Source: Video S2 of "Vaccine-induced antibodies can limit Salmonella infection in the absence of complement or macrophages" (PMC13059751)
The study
The authors immunize mice with outer membrane vesicles (OMV) from Salmonella Typhimurium (STm), challenge them with live bacteria, and ask how antibodies, complement and phagocytes take part in the response.

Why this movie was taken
It is the immunized spleen example in a set of intravital movies comparing immunized and non-immunized mice, in spleen and liver. A male C57BL/6 mouse was given 1 µg OMV 14 days earlier, anaesthetised, and its spleen exposed and imaged on an inverted Leica SP8 microscope. About 10^7 CFU of GFP-expressing STm were injected intravenously at time zero. Green = STm; blue = F4/80 (macrophages); red = Ly6G (neutrophils); both antibodies were injected intravenously 30 min before imaging. Single panel, 121 frames; the printed clock runs from 0 to 10 min 53 s, about 5.4 s per frame on average. Scale bar 74.3 µm. The bottom of the last frame is blank black; the paper does not explain this.

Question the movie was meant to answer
Where do bacteria appear in the spleen after injection, how do they move, and which labelled cells, if any, do they associate with?

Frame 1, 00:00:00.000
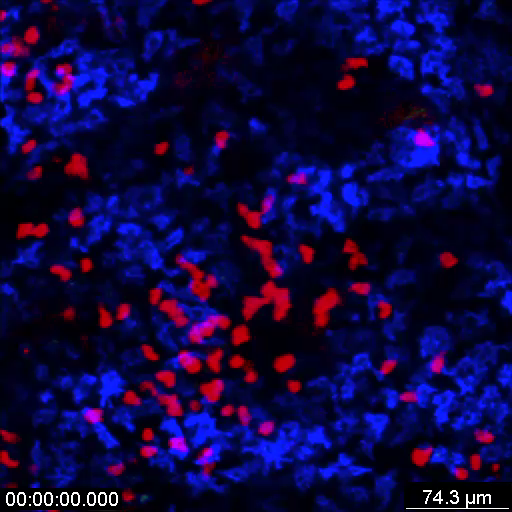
The spleen's red pulp filters blood. Arterial blood empties into an open meshwork, percolates slowly past resident macrophages and drains through venous sinuses, so blood-borne particles have a good chance of touching a phagocyte. F4/80 labels those macrophages here, and they form broken networks of irregular, touching cell bodies. The weakly labelled gaps between them may hold blood spaces, lymphocytes or other F4/80-low cells, which this staining cannot tell apart.

Ly6G marks numerous neutrophils, compact or elongated cells about 10 µm across, single and in clusters. They are densest around an F4/80-poor area in the lower centre. Where the two markers overlap, neutrophils probably lie against or over macrophages; overlap alone does not show engulfment. Neutrophils are thus already present at time zero, but without the non-immunized spleen this cannot be credited to vaccination.

Fourteen days after OMV, this mouse probably carries antibodies against Salmonella surface antigens. Such antibodies can coat bacteria and fix complement, letting phagocytes bind them through Fc and complement receptors; none of this is visible here. The intravenous bacteria will test where that capture happens. For now the tissue is at baseline: I see no convincing GFP-bright bacteria, only a few faint specks and hazy patches that could be autofluorescence.

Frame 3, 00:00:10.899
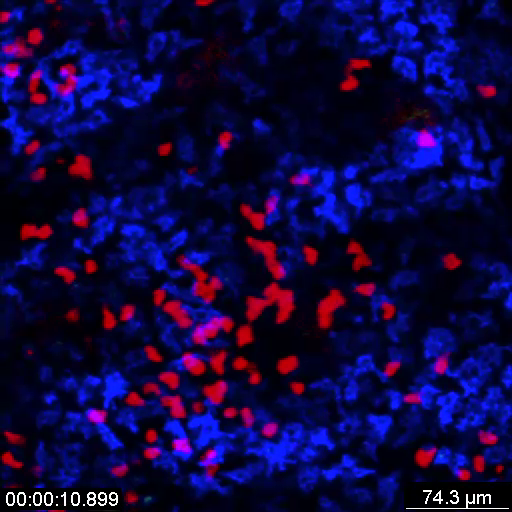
The spleen is still at baseline 11 seconds in. I see no new GFP signal, so no STm has detectably arrived in this plane. Mouse blood circulates within seconds, so the lag probably reflects the time taken to inject and mix the bacteria, plus slow percolation through the red pulp, though bacteria may also be passing outside this plane or between scans.

The neutrophils are lodged in the tissue rather than carried by blood. The same cells keep their shapes and their places beside the same macrophages, while everything shifts together by 2 to 3 µm, probably from breathing or settling of the exposed organ. Interstitial neutrophils in other tissues often crawl at several µm per minute, so 11 seconds is too short to tell slow crawling from arrest.

The faint specks and hazy patches present at time zero shift with the tissue too. They are therefore fixed in place, which favours autofluorescence over circulating bacteria.

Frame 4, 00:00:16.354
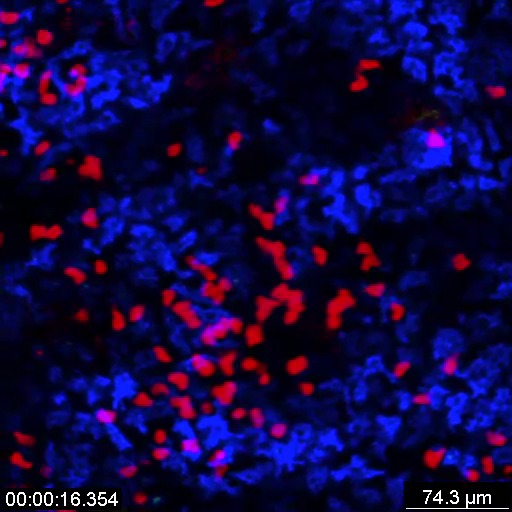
The spleen still shows no detectable arrival of STm at 16 seconds. The few faint GFP-channel specks, including the one at the lower edge and a dim one beside the central neutrophil clusters, were already there 5 seconds ago. They have moved exactly with the surrounding cells, so they remain better explained as autofluorescence than as bacteria carried in blood.

The whole tissue has slid sideways by about 6 to 7 µm, more than in the earlier interval. Neutrophils and F4/80 macrophages move by the same amount and keep their spacing and shapes, so this is displacement of the organ, probably from breathing or settling, and not cell migration. Neutrophil contacts with macrophages are unchanged, which means no response to the injection is visible yet. Any later claim of crawling, or of a bacterium being arrested, has to be judged against neighbouring cells.

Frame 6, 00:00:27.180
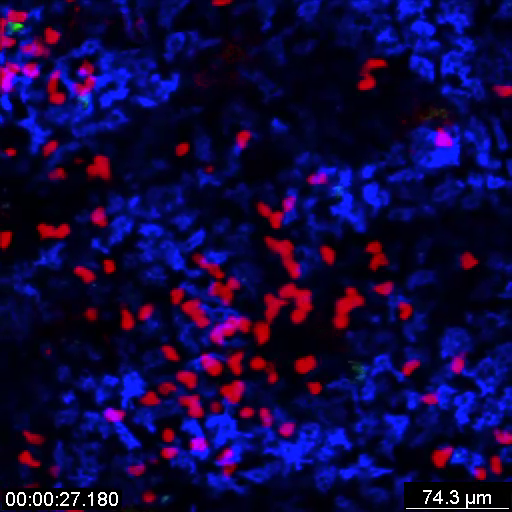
Salmonella has probably begun to reach this part of the spleen. New GFP signals appear together by 27 seconds, where none was visible 5 seconds earlier. The brightest lies against neutrophils in the upper-left cluster. Fainter ones sit on or beside F4/80 macrophages: below that cluster, in the network above the central neutrophils, and at the edge of the F4/80-poor area. Their sites were already in view, so the roughly 6 µm tissue slide did not simply bring them in.

Near-simultaneous appearance at separate sites fits delivery by blood through several parallel red-pulp channels. The brightest patch is several µm wide, larger than one bacterium, so it could be a small clump or bacteria blurred by motion. The faint, ragged signals may be bacteria moving during the scan or lying slightly out of focus.

One frame cannot separate capture from passage. Antibody- or complement-assisted binding is possible but untested here. Neutrophils and macrophages keep their arrangement, so any contact reflects cells already in place, not recruitment.

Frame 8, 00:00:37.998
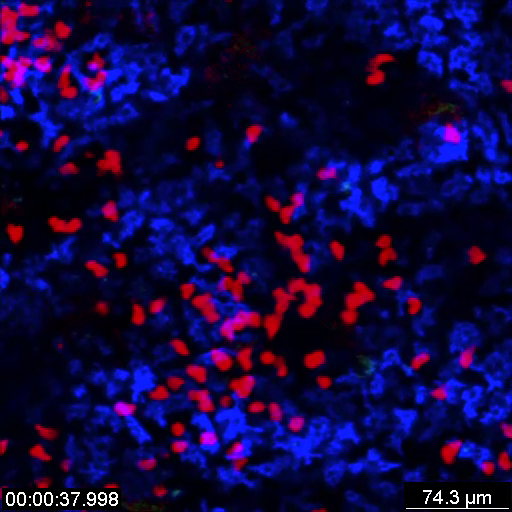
The first bright Salmonella signal was a passing visitor. The GFP patch beside the upper-left neutrophils is gone by 33 seconds and has not returned by 38, although its site is still in view and the neighbouring neutrophils remain in focus. It is therefore best read as bacteria or a small clump carried through by blood, and brief proximity did not lead to visible capture. Movement out of the plane is also possible; killing is unlikely to erase GFP this quickly.

The fainter signals behave differently. Those on or beside F4/80 macrophages and at the edge of the F4/80-poor area persist, moving with the tissue as it slides about 8 µm, so they are fixed to the tissue, not flowing. They are unlikely to be autofluorescence: each site was at background until 22 seconds, rose two- to fourfold within one scan at 27, and did so while F4/80 there stayed equally bright, which argues against a focus shift. Held Salmonella explain this better, probably a little above or below the focal plane because they look hazy. One forms a crescent against an F4/80 cell, but the cell holding each remains unproven.

Neutrophils and macrophages keep their arrangement, with no visible recruitment.

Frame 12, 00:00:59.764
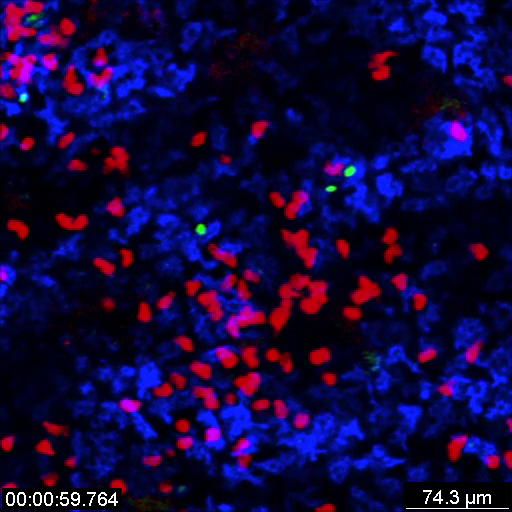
Salmonella is now unmistakably in the red pulp, and some bacteria are being retained. By 43 seconds two GFP-bright bodies appear side by side at the F4/80 network above the central neutrophils, next to a neutrophil. Over the following scans the pair separates to nearly 20 µm. Each then slows, moving no more than about 2 µm between 54 and 60 seconds. This is far slower than free blood flow and fits tethering followed by arrest, most simply on macrophages, though the neutrophil is close enough to take part.

At 60 seconds more bacteria appear: one bright spot beside an F4/80 cell above the central cluster, another overlapping F4/80 near the upper-left neutrophils, and a fainter streak among those neutrophils, at the place the 27-second visitor occupied. Their retention is untested.

The pair's bodies first look about 6 to 7 µm long. Most bodies in the study's non-immunized spleen look as long, so this apparent size suits one or a few bacteria and is no sign of clumping. The upper member, however, nearly doubles in area by 60 seconds, probably because another bacterium joins it. Neutrophils are not converging on them, so the contacts still involve cells already in place.

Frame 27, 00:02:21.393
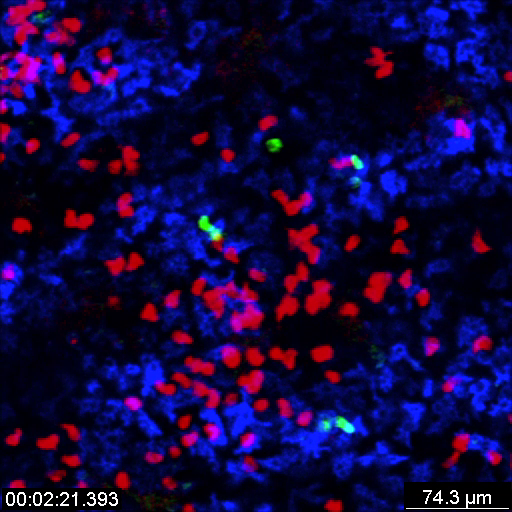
Macrophage-rich red pulp is now collecting Salmonella. Beside the F4/80 cell above the central neutrophils, GFP persists and becomes a curved deposit about 20 µm long. A second deposit appears by 98 seconds in the lower F4/80 network, extends to about 25 µm within half a minute and stays, nearly all of it over F4/80. Division is far too slow for this, so more bacteria are probably lodging there, perhaps antibody- or complement-assisted; overlap does not prove engulfment.

Retention is selective. The bright upper-left spot is gone by 76 seconds, while the faint streak among the neutrophils above it holds. In the earlier pair, the upper member holds between macrophage and neutrophil; its partner stays bright, slides away by roughly 15 µm after about 80 seconds and is gone by 1:54, so I called that arrest too early. Another body lies over the neutrophil itself at 65 to 71 seconds and is then lost, a contact without capture. A further bacterium or clump changes orientation and drifts roughly 25 µm in 65 seconds through an F4/80-poor area, too slow for free flow or swimming; it may be rolling, or riding an unlabelled cell.

Neutrophils are actively changing shape, and the central cluster loosens. One now overlaps the edge of the curved deposit, but its neighbours are not visibly converging.

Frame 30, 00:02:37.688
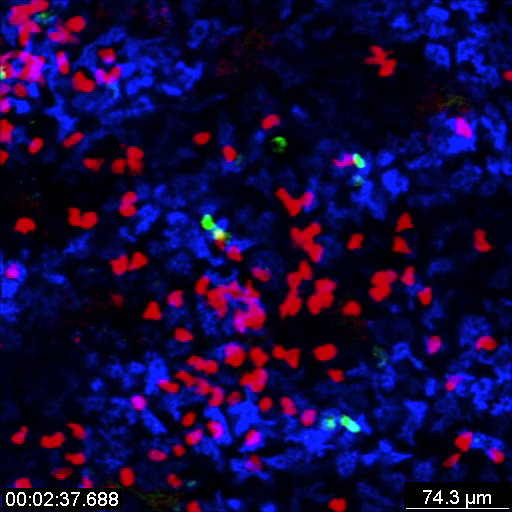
Retention now dominates over arrival. All three bright Salmonella sites (the curved deposit above the central neutrophils, the lower macrophage network, and the macrophage-neutrophil contact) move only with the tissue, which slides about 2 µm. Their bacteria are therefore held firmly against the flow, most simply by the F4/80 macrophages they overlap. Surface binding and engulfment still look the same here.

The bacterium or clump that was drifting through the F4/80-poor area has nearly stopped: once the slide is subtracted, its leading edge advances only about 1.5 µm in 16 seconds, against roughly 6 µm expected at its earlier pace. It also dims to a ragged crescent, so it may be tilting out of focus or lodging on an F4/80-low cell; fading alone does not show killing.

At the lower end of the curved deposit, Ly6G overlap increases, so that neutrophil may be extending over bacteria already held there. Other neutrophils reshape slightly in place without converging. A faint new signal beside one upper neutrophil is too weak to call capture.

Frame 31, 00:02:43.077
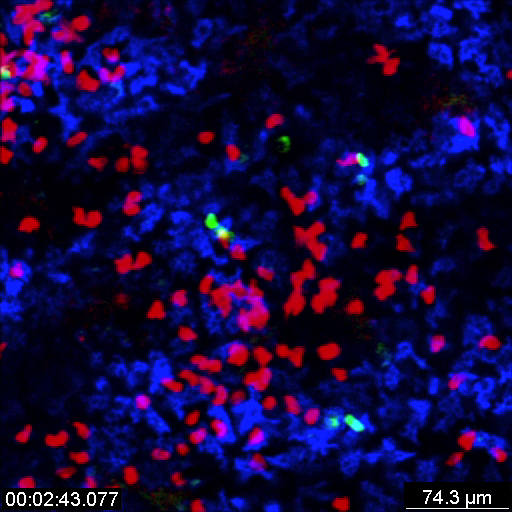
Retention simply holds over these 5 seconds. The Salmonella in the curved deposit, the lower macrophage network and the macrophage-neutrophil contact keep their shape and brightness and travel only with the tissue, which slides another 3 µm or so. That is continued evidence of firm attachment to F4/80 macrophages, or uptake by them, though the interval is too short to show internalisation.

The slowed bacterium or clump in the F4/80-poor area lags or leads its neighbours by only about 1 µm, but its signal thins further to a broken crescent. It is probably leaving the focal plane while remaining loosely held.

At the edge of the upper-left neutrophil cluster, a GFP signal already partly visible is now more fully in view. The slide explains this, so it is not a new arrival; it overlaps cells carrying both Ly6G and F4/80 signal, leaving its host unclear.

The neutrophil overlap on the curved deposit has not grown, so the earlier increase is not yet an established advance. Neutrophils elsewhere stay in place.

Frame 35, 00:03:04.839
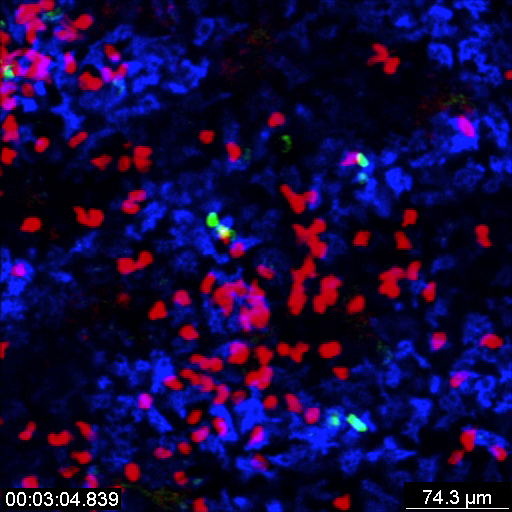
Retention holds for another 22 seconds, and no new bright Salmonella arrives. The curved deposit, the lower macrophage network and the macrophage-neutrophil contact keep their brightness and follow the roughly 1 µm tissue slide, so the bacteria resist flow, either bound to F4/80 macrophages or already inside them. With no new lodging here, much of the first wave may already have passed or been trapped elsewhere.

The bacterium or clump in the F4/80-poor area persists as a dim crescent moving with the tissue. I had read it as leaving the focal plane, but it is still partly in view and now looks arrested, perhaps on an unlabelled cell.

Neutrophils mostly reshape in place. The one at the macrophage-neutrophil contact draws in its far end by about 2 µm and becomes more compact against the bacteria. This could be active engagement or ordinary shape change, since neutrophils without nearby GFP also round up or bend. At the curved deposit, Ly6G overlap persists without clear growth, and neighbouring neutrophils still do not converge.

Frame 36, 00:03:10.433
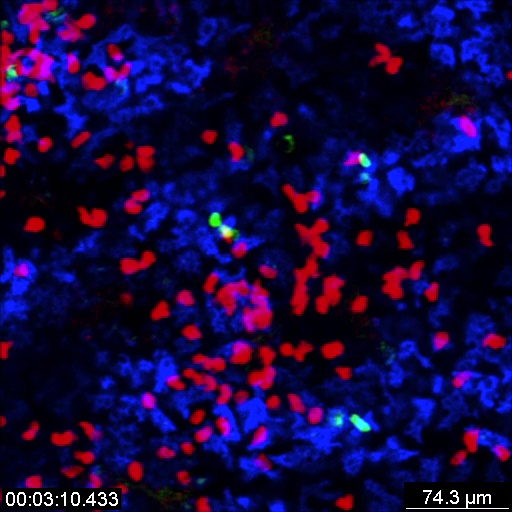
Retention continues with no visible change in host contact over these 6 seconds. At the three main sites, Salmonella move only with the roughly 2 µm tissue slide, as does the dim crescent in the F4/80-poor area, supporting its arrest. No new bright bacteria lodge here.

The sites differ in how strongly they point to macrophages. In the lower network, the elongated deposit overlaps F4/80 along most of its length, and at over 10 µm it probably holds several bacteria, each normally only 2 to 3 µm long. In the curved deposit, the upper end shows little F4/80 overlap, while the lower end meets both F4/80 and Ly6G. I therefore credited that whole deposit to macrophages too readily; its upper end could be held by other bacteria, an F4/80-low cell or the vessel wall.

The neutrophil at the macrophage-neutrophil contact stays compact without further retraction, and its neighbours do not converge.

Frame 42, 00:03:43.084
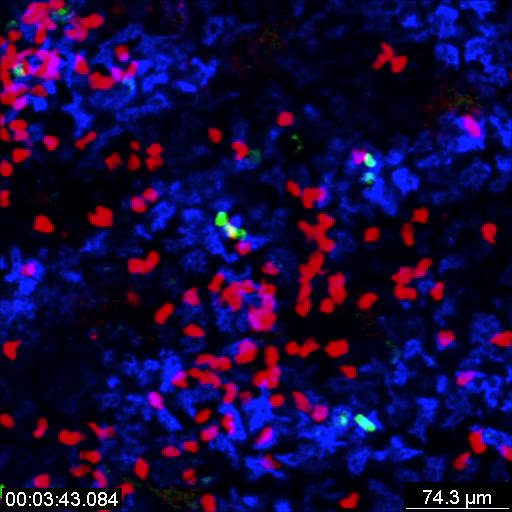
Retention continues for another 33 seconds. Salmonella at the three main sites follow the roughly 4 to 5 µm tissue slide, so they remain bound or internalised rather than carried off by blood. A GFP signal entering at the lower-left edge lies in tissue the slide has just exposed, so it cannot count as a new arrival.

The curved deposit is changing in place. A GFP lobe spreads from its lower end, lengthening the deposit from about 22 to 26 µm, through added bacteria, rearrangement or focus. Ly6G overlap falls slightly at that lower end but doubles over the middle and upper part, so the neutrophil signal is moving up the deposit, not leaving it. That fits a neutrophil sliding over bacteria already held, although cells stacked in depth could look the same. The crescent in the F4/80-poor area stays put but thins to fragments, which could equally be defocus or GFP loss.

Neutrophils are motile in shape but not in position. Away from bright bacteria, one fills in its notch and rounds up, while touching cells or lobes separate by a few µm. This looks like ordinary local probing, not a directed response, and no neutrophils converge on the deposits.

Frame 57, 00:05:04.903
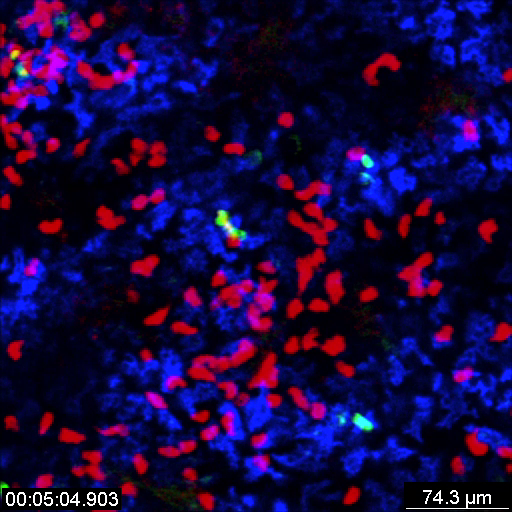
Neutrophils are now engaging some of the retained Salmonella. The neutrophil just below the curved deposit crawls steadily about 8 µm relative to the tissue over these 82 seconds, close to 6 µm per minute, and ends against the deposit's lower end. Ly6G signal also covers about three times as much of the upper part as before. Engulfment and simple overlap in depth still look alike, and the same cell, or a second one, could be covering the upper end.

In the upper-left neutrophil cluster, a GFP spot overlapping Ly6G emerges from about 4:21, is bright by 4:38 and is still there 27 seconds later, so bacteria are probably being held on or in a neutrophil there. Beside an upper neutrophil, where a GFP body had drifted past earlier, faint GFP now forms a ring about 10 µm across around a dark centre, as if bacteria lay on or in an unlabelled cell, though defocus can look similar. The lower macrophage deposit and the macrophage-neutrophil contact are unchanged, while the crescent in the F4/80-poor area has almost vanished, by defocus or GFP loss.

Elsewhere, neutrophils elongate, split from neighbours and shift by several µm without a common direction. The engagement at the deposit therefore looks local, whether guided by bacterial or complement cues or met by chance during crawling.

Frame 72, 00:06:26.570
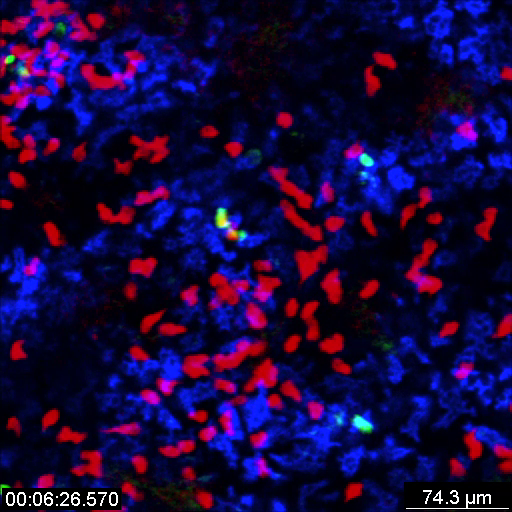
Neutrophil coverage of the curved Salmonella deposit keeps rising without visible loss of bacteria. Over these 80 seconds, Ly6G signal pushes several µm into the waist of the deposit while the surrounding tissue barely moves, and its mean level over the GFP climbs by about a sixth. The band of GFP now reads as an upper and a lower mass with a thin, Ly6G-covered waist between them. The lower mass keeps about 90 percent of its area and the whole deposit about 95 percent, so a neutrophil is probably spreading over bacteria already held there, or masking or displacing them. Uptake is possible but unresolved, and the thinning does not demonstrate killing.

In the upper-left cluster, the bright GFP spot moves about 5 µm while a neighbouring GFP signal stays put, and it loses its Ly6G overlap by about 6:00. My inference that a neutrophil held it is now weaker; a crawling cell could still be carrying it. The lower macrophage deposit and the macrophage-neutrophil contact hold.

Elsewhere, neutrophils elongate, and the notched upper-right one resolves into two bodies, more likely touching cells parting than division, since mature neutrophils do not divide. Still no field-wide convergence appears.

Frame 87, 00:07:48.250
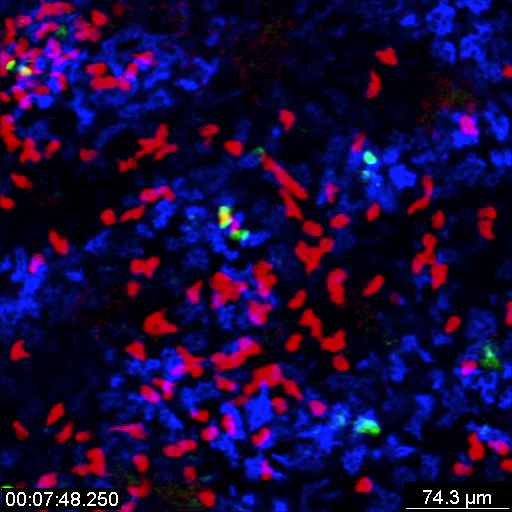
Salmonella is still lodging in new places, so delivery has not ended. A hazy GFP deposit about 15 µm across enters from the right-hand edge at about 6:43, travels roughly 10 µm by 6:54, then stays among F4/80 macrophages beside a Ly6G-positive cell. It is probably a captured clump, or bacteria carried by an unlabelled cell; its host is unresolved. The lower macrophage deposit also grows by nearly half between about 7:15 and 7:32, and its new part extends beyond the F4/80 cell.

At the curved deposit, Ly6G overlap leaves the lower GFP and concentrates on the upper mass. The lower GFP is a little broader again and the whole deposit is no smaller than at 6:26, so the neutrophil moved over bacteria without removing them. At the macrophage-neutrophil contact, the neutrophil thins and draws away while the bright GFP stays with F4/80, strengthening macrophage retention there.

One elongated neutrophil steadily advances its front about 12 µm until it meets the ring-like dim GFP patch. That site was dark before bacteria reached the tissue, so the patch is probably Salmonella. This could be attraction or chance crawling, since other neutrophils bend or separate without converging.

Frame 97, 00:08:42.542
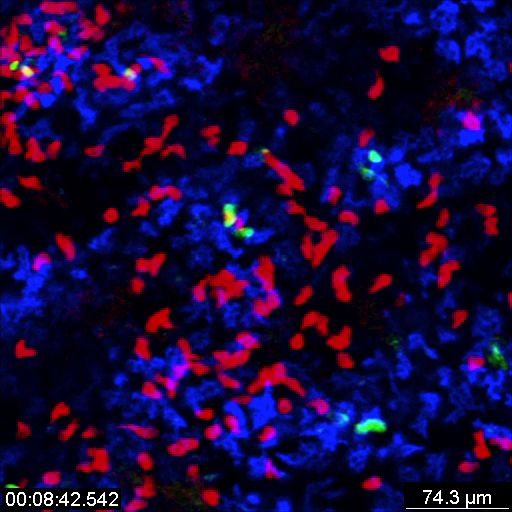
Salmonella is still being caught, and retention remains selective. A GFP spot appears by 8:26 among touching neutrophils and F4/80 cells in the upper-left tissue, just right of the main cluster, and stays for at least 16 seconds. It overlaps both markers, so its host is unclear. Another signal appears by 8:04 beside the F4/80 cells left of the curved deposit, fades over the next scans and is gone by 8:42, fitting brief tethering then release or loss of focus.

The lower macrophage deposit brightens and lengthens by a few µm, through added bacteria, rearrangement or better focus. The right-edge deposit moves with the tissue, confirming that it is held, while the adjacent Ly6G-positive cell does not advance. The curved deposit keeps its full GFP area while Ly6G over it declines, so neutrophil contact there is easing and leaving the bacteria behind.

The elongated neutrophil's front has stopped at the dim GFP patch, which is now partly overlapped by Ly6G. Contact-dependent arrest is possible, but uptake is not shown. Other neutrophils bend and separate without converging.

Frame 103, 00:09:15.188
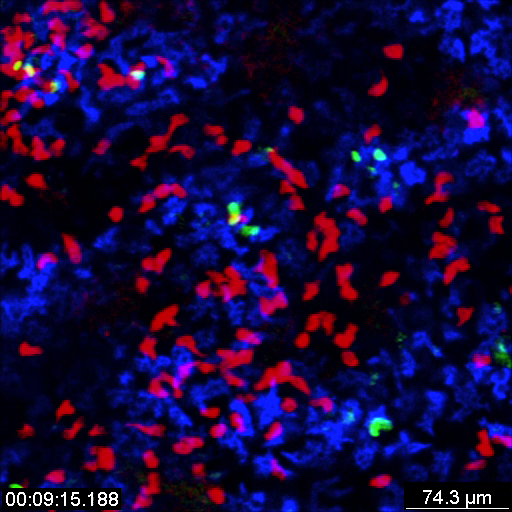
Salmonella are still being caught, and one capture can now be followed. In the upper-left cluster, a dim GFP signal travels about 15 µm in 11 seconds, slows, and stops by about 9:00. It then holds where Ly6G and F4/80 cells meet. Slowing before arrest suggests tethering to a phagocyte or vessel wall, possibly through antibody or complement, though its host is unresolved. The nearby 8:26 spot also holds, moving only with the roughly 4 µm tissue slide.

Retained bacteria are not all fixed. In the F4/80 network right of the elongated neutrophil, the dim deposit beneath the bright body swells from 8:42 and appears to release a ragged GFP body, which slips past the bright one and lies about 17 µm from it by 9:15, faster than typical neutrophil crawling. The bright body keeps its size throughout while the dim deposit shrinks, so the dim deposit is the likely source. The lower macrophage deposit shortens from about 22 to 17 µm and curls downward, off its F4/80 cell. Bacteria swinging on a partial attachment, or rotation in depth, explain this better than a macrophage gathering them in.

The Ly6G signal over the curved deposit keeps declining while its GFP stays. The elongated neutrophil stays at its GFP patch, and other neutrophils reshape without converging.

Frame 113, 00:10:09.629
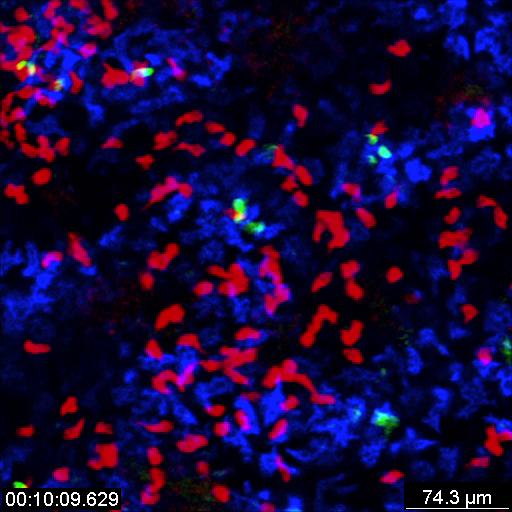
Even firmly held Salmonella can be partly lost. At the lower macrophage deposit, the curled end swings out into a tail by 9:26, pinches off as a separate body by 9:42, then shrinks to a faint wisp by 10:09, while the upper part stays on F4/80. The detached piece lies mostly off F4/80, so part of the deposit was probably free in the flow, hence surface-bound, and has detached or tilted out of focus; killing is unproven.

The GFP body that separated near the right-hand F4/80 network now moves only about 14 µm in 54 seconds, mostly in the first 40, and ends under a neutrophil. This slow travel fits tethered rolling or carriage by an unlabelled cell, and makes free release less likely.

A GFP spot seen only at 9:53 in an F4/80-poor area suggests bacteria still pass in blood. The elongated neutrophil resolves into two bodies, so it may have been two touching cells; the front one remains at the dim GFP patch. No wider neutrophil convergence appears.

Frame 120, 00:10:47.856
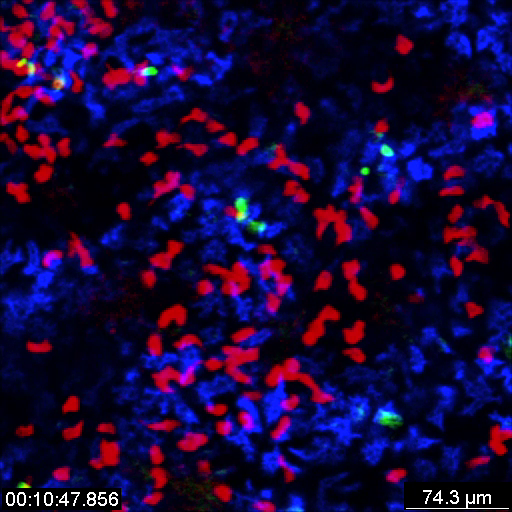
Salmonella continues to split into a held fraction and a loosely attached one. Near the right-hand F4/80 network, the brightest body moves only with the roughly 2 µm tissue slide. The dim deposit beneath it gives off a second, smaller GFP body, which jumps about 6 µm between 10:15 and 10:20, then drifts only a few µm more and looks rounder. Such a jump followed by near-arrest fits a tether slipping and catching again, though carriage by an unlabelled cell is still possible. The body beneath the neutrophil dims to a wisp by about 10:37, from defocus, release or GFP loss, so it is not an established neutrophil capture.

The lower macrophage deposit loses its remaining tail but stays compact on F4/80. The curved deposit also holds: Ly6G over it has sunk to about the level seen at 2:21, half its 6:26 value, while its GFP covers slightly more area than then. Neutrophil contact was therefore transient and did not visibly clear these bacteria. In the upper-left cluster one retained spot overlaps Ly6G more strongly, which may be closer neutrophil contact or overlap in depth.

Neutrophils bend and round up in place, still without converging. Whether vaccination strengthens this retention needs the non-immunized spleen.

